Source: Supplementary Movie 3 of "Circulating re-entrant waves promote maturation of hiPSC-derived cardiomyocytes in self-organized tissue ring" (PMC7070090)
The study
The authors plate cardiomyocytes derived from human induced pluripotent stem cells (line 253G1) around a central pillar in a silicone (PDMS) well, where they gather into a three-dimensional tissue ring. They record how activity spreads in such rings, with no external pacing in routine culture, and compare the properties of the cells between rings.

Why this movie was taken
It belongs to the electrical characterisation of the rings. A ring was formed on a microelectrode array so that electrical (field potential) and optical signals could be recorded together. The cells express the calcium sensor GCaMP3 (green, brighter when calcium rises). After a title card, the large panel shows green fluorescence from part of a ring; a small grey transmitted-light inset at lower right shows the same kind of view. The dark dots and lines are presumably the array's electrodes and their leads. The related supplementary figure uses day 6 rings; the age of this one is not stated. The methods give 30 frames per second for calcium imaging; playback speed is not stated. No clock or scale bar is visible in the first and last frames.

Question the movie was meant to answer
How does the calcium signal in this part of the ring change over time and across the tissue, and how does it compare with any electrical signal shown?

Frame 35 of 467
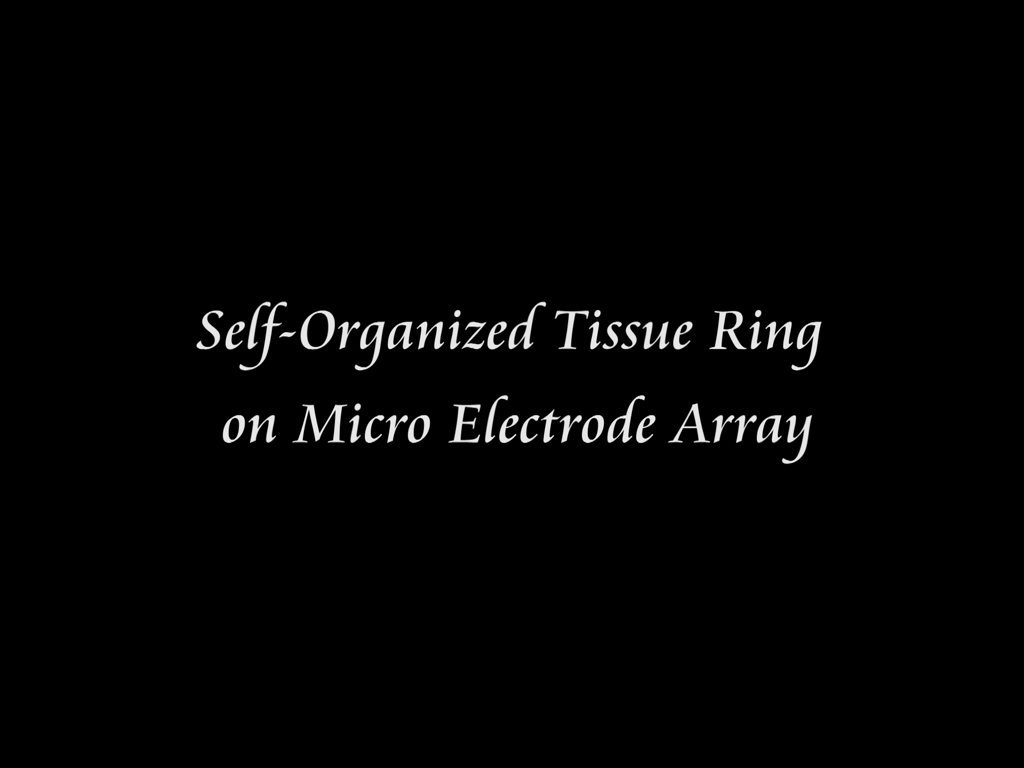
The system is a ring of human cardiomyocytes, derived from 253G1 induced pluripotent stem cells, that gathered themselves around a pillar into three-dimensional tissue and here sit on a microelectrode array. In cardiomyocytes generally, an action potential opens L-type calcium channels, and the entering calcium triggers further release from the sarcoplasmic reticulum, although in immature iPSC-derived cells this store usually contributes less. Calcium binding to troponin starts contraction; SERCA and the sodium-calcium exchanger then clear it. Gap junctions pass depolarising current between neighbours, so a beat can spread as a wave. In a closed loop, a wave may circulate and re-excite tissue that has recovered, or a spontaneously active site may fire repeatedly; a view of only part of the ring may not separate these.

GCaMP3 brightens as cytosolic calcium rises, but it lags the voltage change and decays slowly, whereas the electrodes sense the faster extracellular field potential. The comparison therefore asks whether each calcium transient follows an electrical event, and in what order regions activate.

The tissue's present state is unknown: this frame is only a title naming a self-organized ring on a microelectrode array, with no cells or trace visible, so beating, rhythm and wave direction all remain to be shown.

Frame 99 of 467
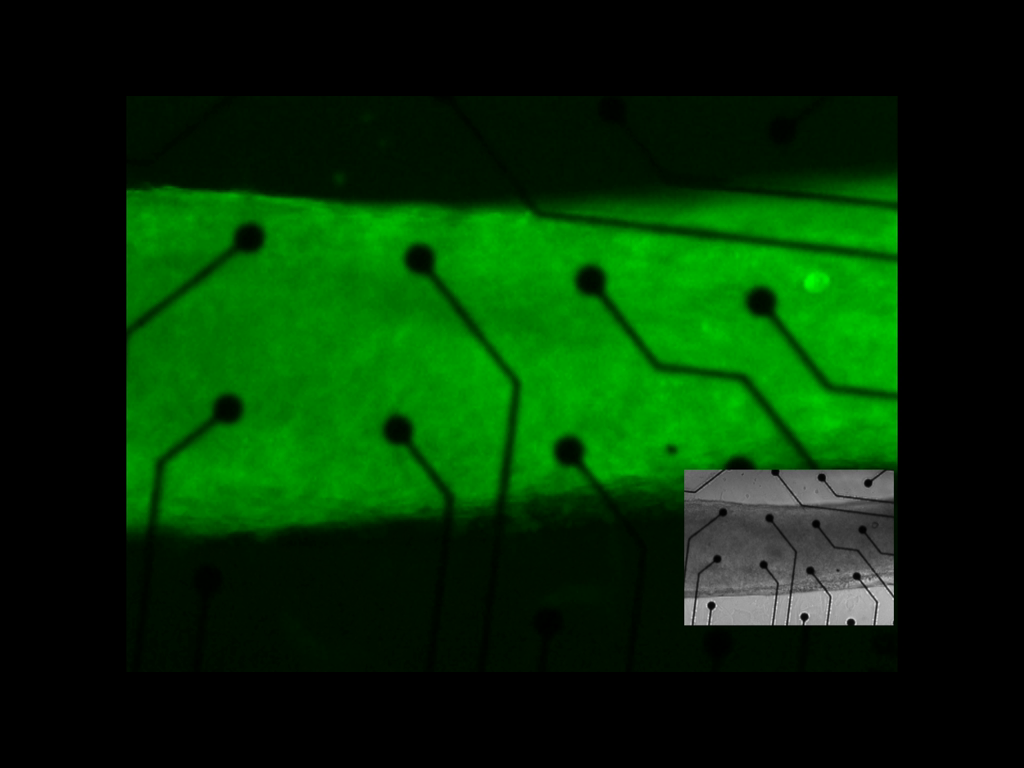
The cardiomyocytes form one continuous band across the array, with no visible gap that would interrupt gap-junction coupling. GCaMP3 fluoresces across the whole segment. This first tissue view cannot separate a calcium transient from resting fluorescence, because there is no earlier tissue image for comparison. The signal is somewhat stronger toward the right and along parts of the margins than in the left centre; that could be a calcium gradient within a passing wave, or simply differences in tissue thickness or sensor expression.

Fine streaks run along the lower margin, suggesting that cells or matrix there align with the ring's circumference, probably under tension. In cardiac tissue generally, such alignment favours conduction along the fibres. One round, very bright body may be a rounded, calcium-loaded or strongly expressing cell.

Several electrodes lie against the tissue and others outside it, but no field-potential trace is shown, so the electrical comparison cannot yet be made.

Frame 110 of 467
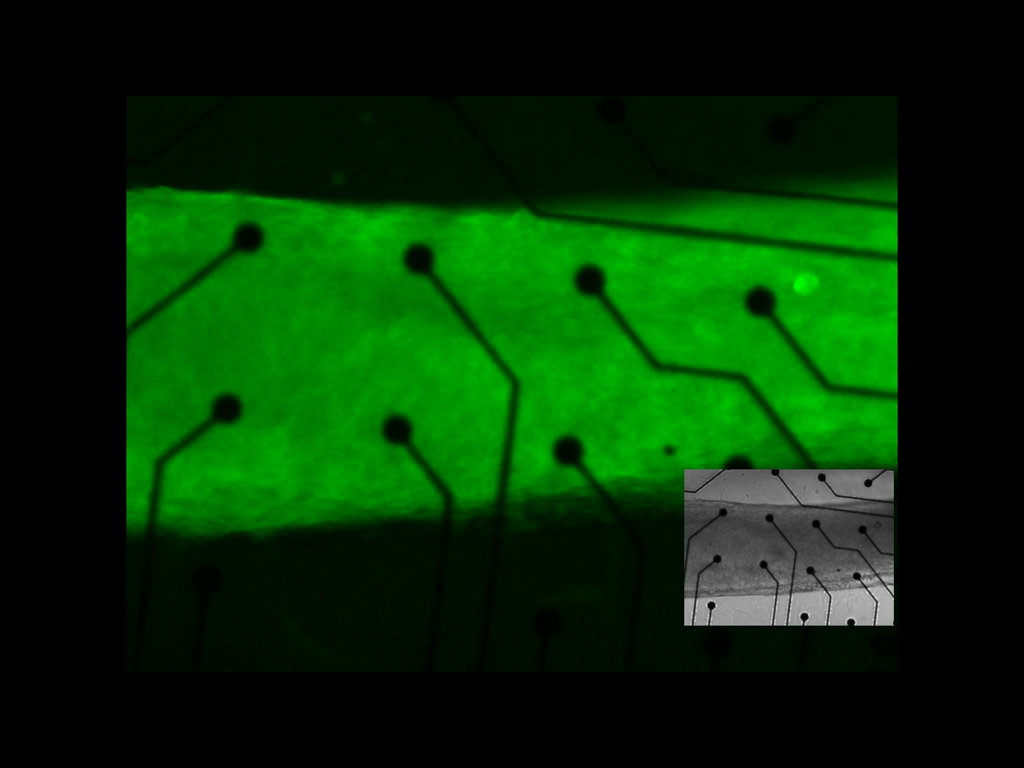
The cardiomyocytes finish one calcium transient and start the next. GCaMP3 fluorescence falls across the whole segment to a minimum near frame 106, probably as SERCA and the sodium-calcium exchanger clear calcium, then climbs over about four frames. Frame 99 therefore caught a transient, not rest.

The tissue contracts with each transient. The round bright body, apparently carried by the tissue, is pulled furthest toward the left-hand electrodes near frame 100, drifts back as calcium falls, edges a little farther right over frames 106 to 108, then jerks left by frame 110. Calcium is already rising at frame 108, before the leftward jerk, the order expected of excitation-contraction coupling.

The upstroke is not simultaneous. At frame 108 the tissue around the round body has made about half of its rise, the left centre about a quarter, and the far left almost none, so activation probably enters from the right, although one beat is limited evidence. A fixed right-left contrast from thickness or sensor expression also persists at high and low calcium. Bright states about 11 frames apart would mean a fast rhythm, near 160 per minute if one video frame is about a thirtieth of a second; re-entry or a rapid focus could each produce it.

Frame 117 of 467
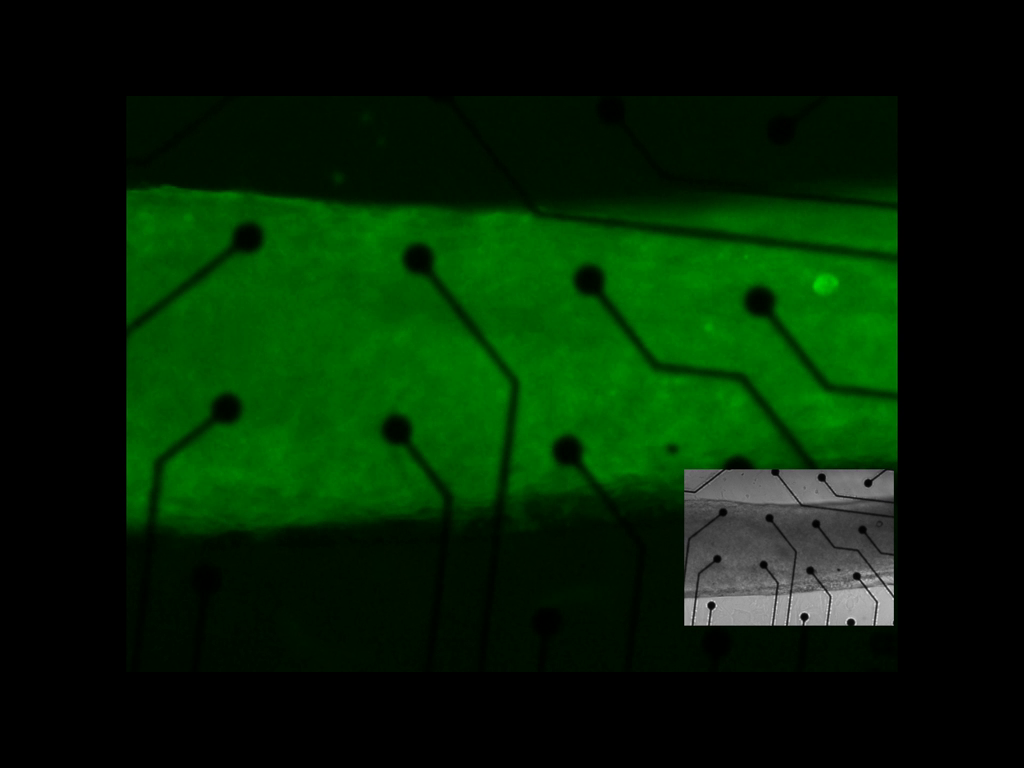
The cardiomyocytes now clear calcium and relax, completing the beat that began just before frame 110. GCaMP3 fluorescence falls steadily across the segment, slower than its roughly four-frame rise, which fits a quick calcium influx and release followed by slower removal, with the sensor's own decay prolonging the tail. Mechanical recovery follows a different course: the round body is pulled furthest toward the left-hand electrodes at frame 111, swings back mostly by frame 115, then nearly stops while fluorescence still declines.

Shortening is not uniform along the tissue. The small bright spot moves the same way about half as far as the round body, and a dark speck near the lower margin only about a seventh as far. The round body therefore times the beat well but does not measure local shortening, because displacement depends on depth, anchorage and where the tissue shortens most.

At frame 117 both sides are still dimming and no part has clearly begun the next upstroke, although the body has again edged slightly right, as it did before the last beat.

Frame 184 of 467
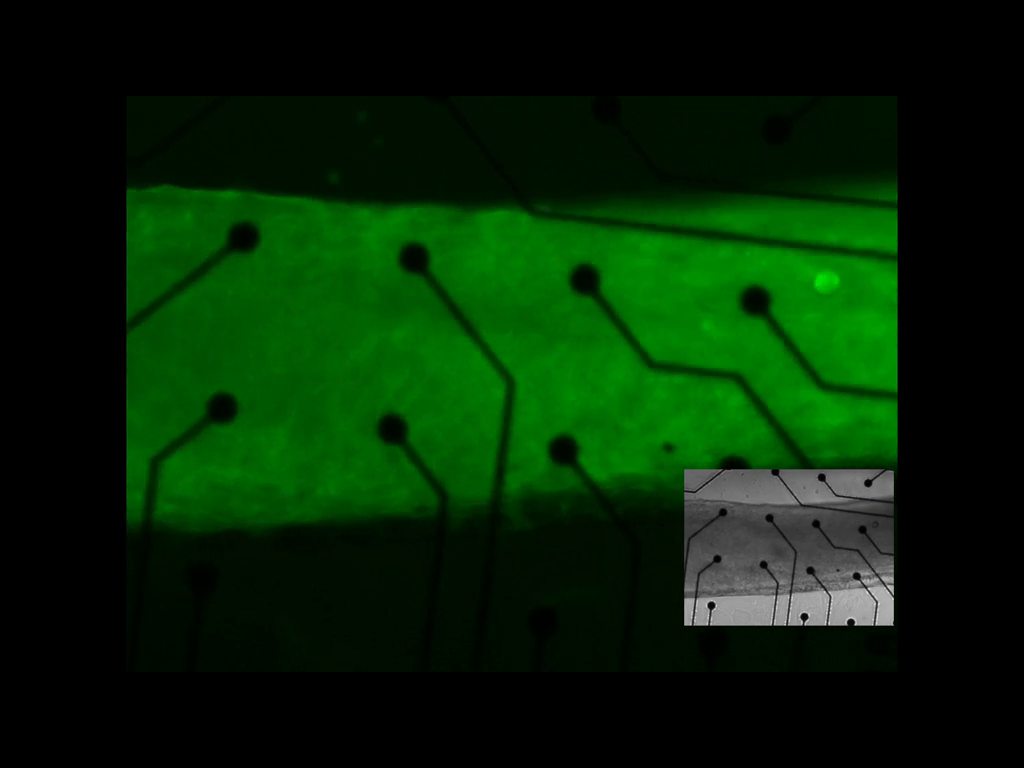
The cardiomyocytes keep the same fast rhythm. Bright peaks near frames 110 and 176 are 66 frames apart, which would fit six cycles of about 11 frames. Calcium clearly rises before the contraction: GCaMP3 is already bright at frame 174 while the round body is still near its resting place, and the body then jerks leftward by frame 176. It swings most of the way back by frame 179 and creeps through the rest by frame 183, so relaxation has a slow tail.

By frame 184 the next transient has begun, and it starts unevenly. Tissue around the round body brightens while the left centre is still dim; the left was also behind at frame 173, and both sides were bright by frame 176. Activation therefore probably travels right to left through gap junctions, as the upstroke at frame 108 suggested, although thickness or sensor differences exaggerate the contrast.

A repeated direction fits a circulating wave or a regular focus outside the view.

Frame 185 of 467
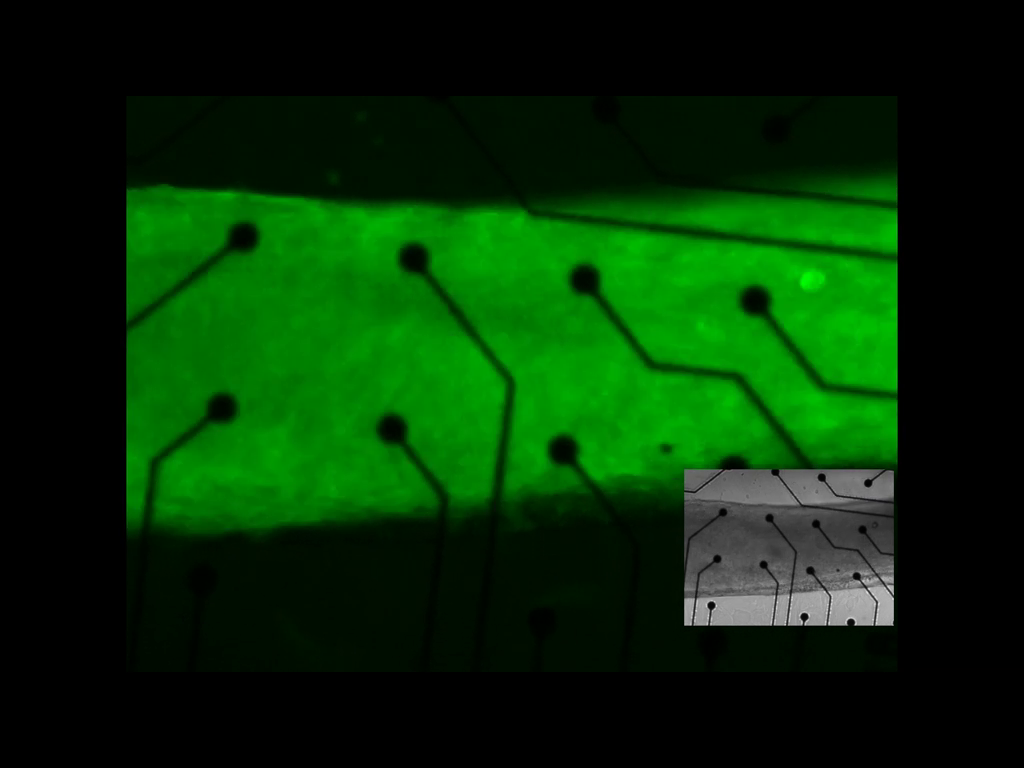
The cardiomyocytes in the left and centre of the segment now join the upstroke that the tissue around the round body had already begun. GCaMP3 brightens strongly between the left-hand electrodes, where it was dimmest, while the right also rises further. This step is about twice the usual one-frame change, so the video probably skips an acquired frame here. The late catch-up on the left repeats the earlier beat and supports activation spreading right to left, probably through gap junctions. The delay between the two sides is about one frame or less, too short and too coarsely sampled in one beat to give a conduction speed.

Contraction begins in the same interval: the round body jerks toward the left-hand electrodes, and the dark speck in the tissue shifts slightly the same way. Calcium was already up around the body at frame 184, before this movement, so troponin-driven shortening again follows the calcium rise. The pull to the left does not itself show wave direction, because it depends on where the tissue is anchored and which part shortens most.

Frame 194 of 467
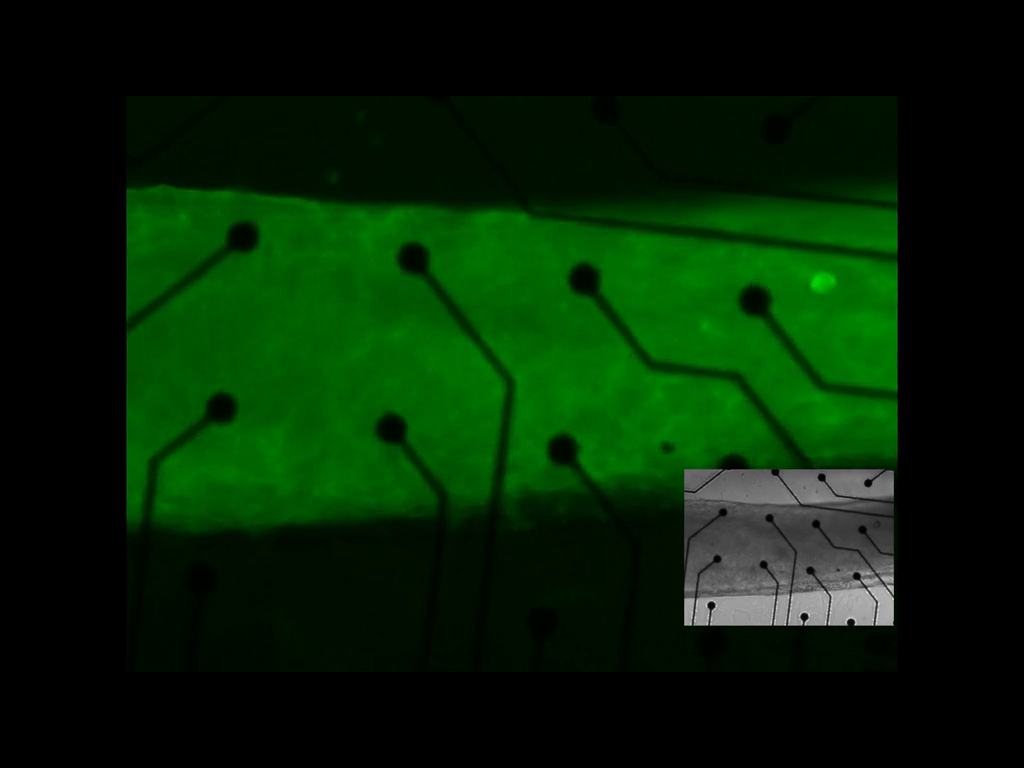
The cardiomyocytes pass peak contraction and clear most of this beat's calcium. The round body is pulled furthest at about frame 187, when GCaMP3 around it has already dimmed from its frame 186 peak but the left centre is still near its own peak. Peak shortening thus trails local peak calcium by about a frame, and the left runs later than the right. The small bright spot and the dark speck reach their extremes in the same frame, so the lag is not peculiar to the round body; it fits the time troponin and crossbridges need to build force. The body's return is fastest up to about frame 191 and then slows, while the dark speck makes a much smaller excursion and is back by then.

By frame 194 the whole segment is dim, as expected just before the next upstroke, and the body and small spot have already edged farther right. The tissue still fluoresces well above its surroundings. Probably this is mostly the sensor's resting signal, but at such a fast rate calcium removal, or GCaMP3's own decay, may not finish between beats. Without a pause in beating, these cannot be separated.

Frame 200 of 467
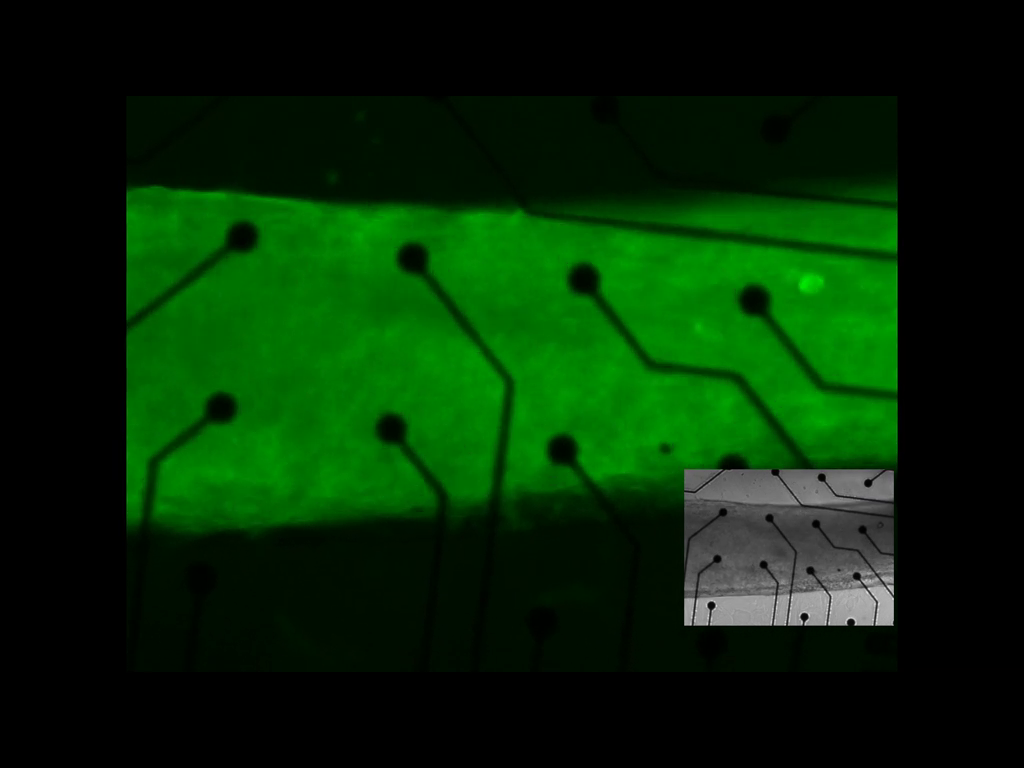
The cardiomyocytes fire the next beat on schedule, with peak contraction near frames 197 to 198, about 11 frames after the last. Both the rise and the fall of calcium are ordered across the tissue. At frame 195 GCaMP3 around the round body and the right-hand electrodes has made about four fifths of its rise, while the left centre has made only about three fifths and catches up over frames 196 to 197. By frame 200 the right has lost a little more than half of its rise and the left a little less than half. The fixed contrast from thickness or sensor expression is still there, but it cannot create a timing difference, so this strengthens the case for a wave passing right to left through coupled cells.

Shortening again trails calcium: the round body has barely moved at frame 195, is pulled furthest by frames 197 to 198, then starts back as calcium is cleared. The regular repeats still fit either re-entry or a steady focus, and no field-potential trace is shown to time the electrical event.

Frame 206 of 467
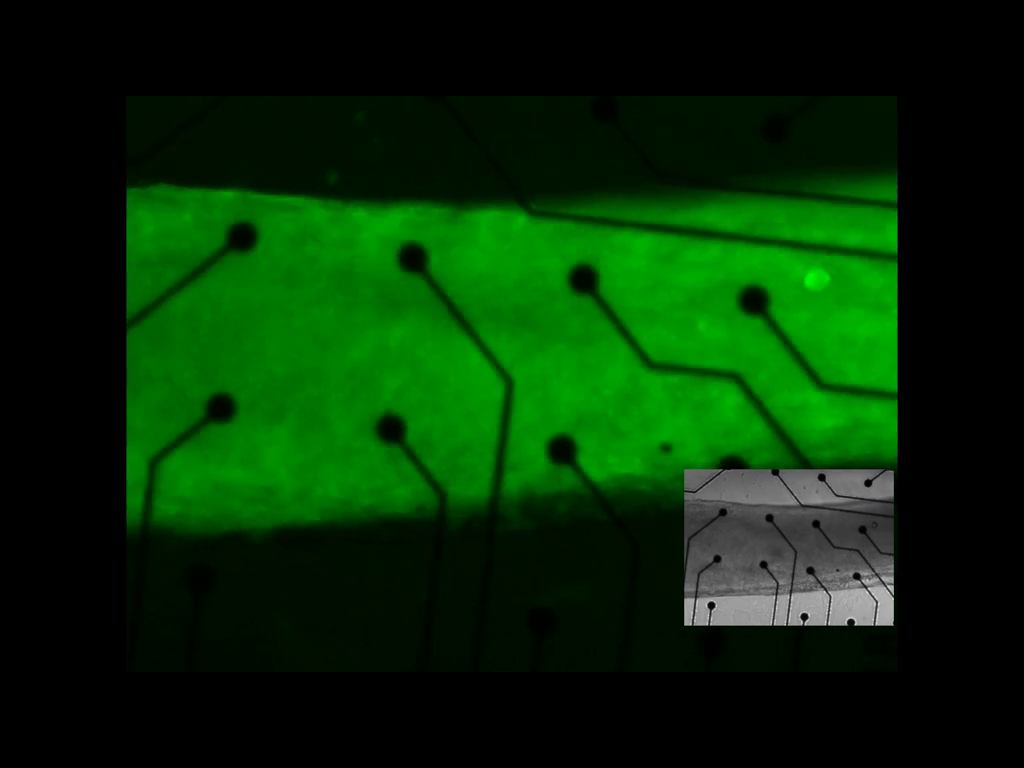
The cardiomyocytes finish clearing one beat's calcium and start the next, about 10 to 11 frames after the last upstroke. GCaMP3 dims to a minimum near frame 204, then brightens first around the round body and the right-hand electrodes at frame 205. The left centre follows clearly only at frame 206, again the order expected of a wave passing right to left.

Movement adds mechanical support. After returning quickly and then almost stopping by frame 204, the round body jerks farther right at frame 205, away from the left-hand electrodes, before starting back at frame 206. The small bright spot nearby makes a similar but smaller shift. Probably tissue farther right activates and shortens first, stretching this still-relaxed part toward it until the local cells contract in turn. One frame of small displacement is limited evidence, and tissue anchorage could also shape it. This view cannot by itself tell re-entry from a focus to the right.

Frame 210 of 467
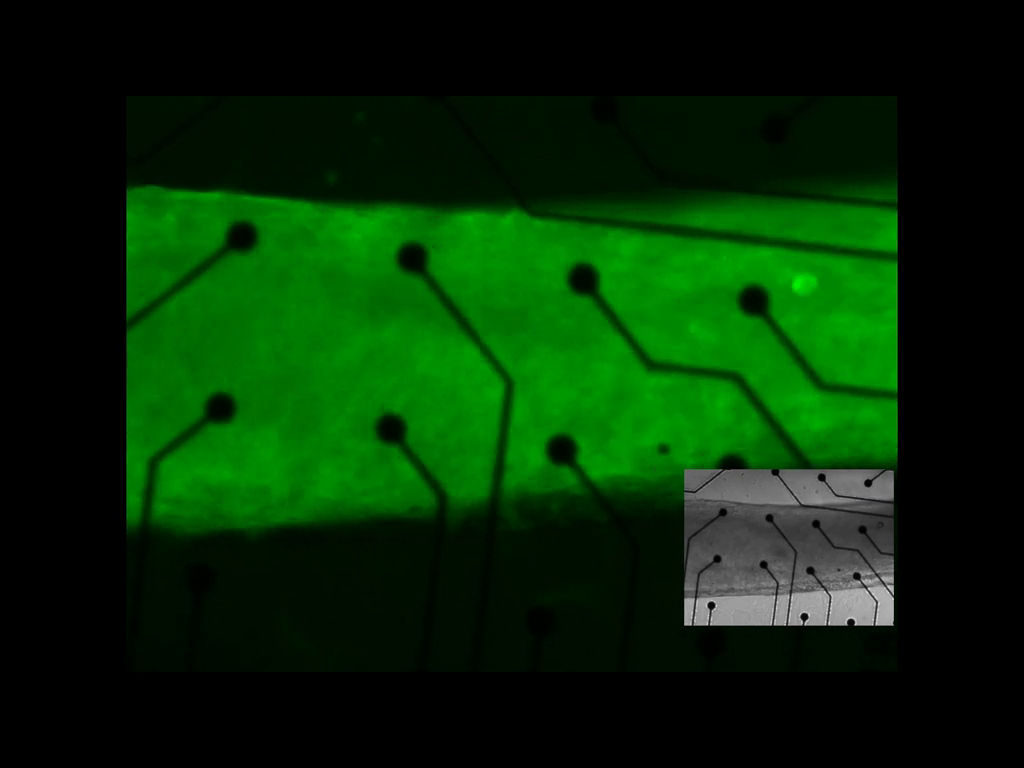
The cardiomyocytes complete this beat's contraction and begin to relax, with calcium clearance again starting first in the tissue around the round body. GCaMP3 stays bright across the segment through about frame 208. By frame 210 the right side has dimmed clearly, while the left centre is little changed from frame 206. Tissue that activated first is therefore also the first to recover, repeating the order at frame 200 and fitting a wave passing right to left.

The round body is pulled toward the left-hand electrodes, furthest at frame 209, and starts back by frame 210; the dark speck makes a much smaller shift the same way. Peak shortening thus trails the calcium plateau and falls roughly 11 to 12 frames after the previous one, so the rhythm holds. The body's position does not change between frames 207 and 208, possibly a repeated video frame, so one-frame delays should be read cautiously. Re-entry and a focus remain unresolved.

